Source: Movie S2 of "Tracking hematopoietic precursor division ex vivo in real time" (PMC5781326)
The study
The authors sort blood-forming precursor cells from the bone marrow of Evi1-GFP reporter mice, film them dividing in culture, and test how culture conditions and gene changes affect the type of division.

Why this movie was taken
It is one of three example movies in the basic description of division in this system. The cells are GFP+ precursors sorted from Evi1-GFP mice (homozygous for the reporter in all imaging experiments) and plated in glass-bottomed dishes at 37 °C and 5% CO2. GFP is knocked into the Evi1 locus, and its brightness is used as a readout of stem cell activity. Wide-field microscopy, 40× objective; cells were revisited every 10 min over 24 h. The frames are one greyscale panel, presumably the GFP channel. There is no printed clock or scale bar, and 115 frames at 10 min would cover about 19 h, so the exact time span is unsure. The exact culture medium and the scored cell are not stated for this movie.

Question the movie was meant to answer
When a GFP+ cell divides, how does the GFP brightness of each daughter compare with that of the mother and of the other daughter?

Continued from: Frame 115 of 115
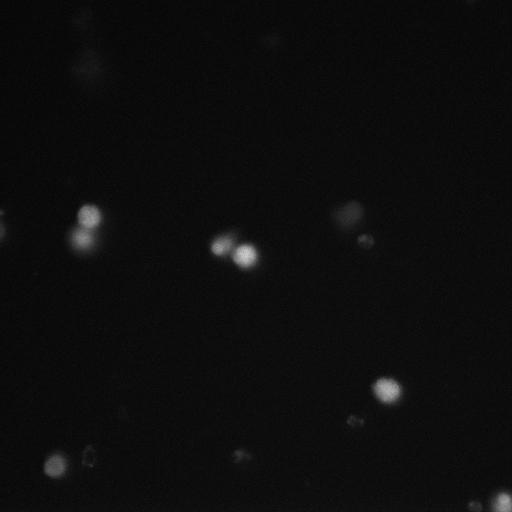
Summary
Evi1-GFP precursors carry soluble GFP made from the Evi1 locus. Brightness reports recent Evi1 transcription, smoothed by GFP's persistence and distorted by cell thickness and focus. Times are nominal, at 10 min per frame. Through most of the roughly 19 h, the cells crawl and change shape, probably by actomyosin remodelling of the cortex. Several elongated or two-lobed cells resemble dividing cells but recover as single bodies. Death outnumbers division. One cell abruptly loses its GFP at about 1.3 h, three more rupture between about 7.5 and 7.8 h, and a fifth at about 8.7 h. The last four condense or turn uneven before losing most of their GFP in one step, and two of them pass through a hollow GFP shell with blebbing, suggesting apoptosis ending in rupture. The isolated left cell stays large and mostly round for hours, gains about 15–20% in total GFP, then divides at about 16.5 h within one 10-minute step. Its daughters remain in contact to the end. Most survivors keep their total GFP within a few per cent, so bleaching is slight and their reporter state looks fairly stable.

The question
The movie answers this partly, for one division. The left precursor (last seen single in frame 99) is replaced by two daughters in frame 100. Their summed GFP equals the mother's. The daughters are slightly unequal in size and hold about 45% and 55% of it, but their GFP concentration is nearly the same. Each looks about four-fifths as bright as the mother, as expected for thinner cells at equal concentration; a division in the authors' companion movie labelled symmetric renewal shows a similar fall. That looks like sharing of the reporter by volume. In frame 115 the lower daughter is blurred, so its apparent dimness cannot be read as asymmetry. The two and a half hours of follow-up are probably too short for inherited GFP to reveal different Evi1 transcription. One division cannot establish how often symmetric outcomes occur or whether both daughters stay stem-like.

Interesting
1. The sisters stay in contact for two and a half hours while rolling around each other. A persistent midbody bridge or adhesion could hold them, perhaps allowing signalling or late GFP exchange. The contact is clear; its cause is not. A midbody marker and photobleaching of one sister would test this.

2. The dimmer central cell repeatedly approaches and leaves its nearly stationary partner, whereas a dim visitor crosses the whole field in under an hour. Attraction, weak adhesion or confined wandering could explain the local behaviour. I am confident of the encounters but unsure they are directed. Comparing many tracks with randomised pairs, then blocking integrins or CXCR4, would help.

3. Four cells of very different GFP brightness and position rupture within about 70 min, three of them within about 20 min. A shared stress, such as light dose or medium change, could trigger this, but so could chance with so few cells. The reporter level gives no obvious protection. Caspase and membrane-permeability dyes, varied light exposure and unilluminated control dishes would separate these causes.

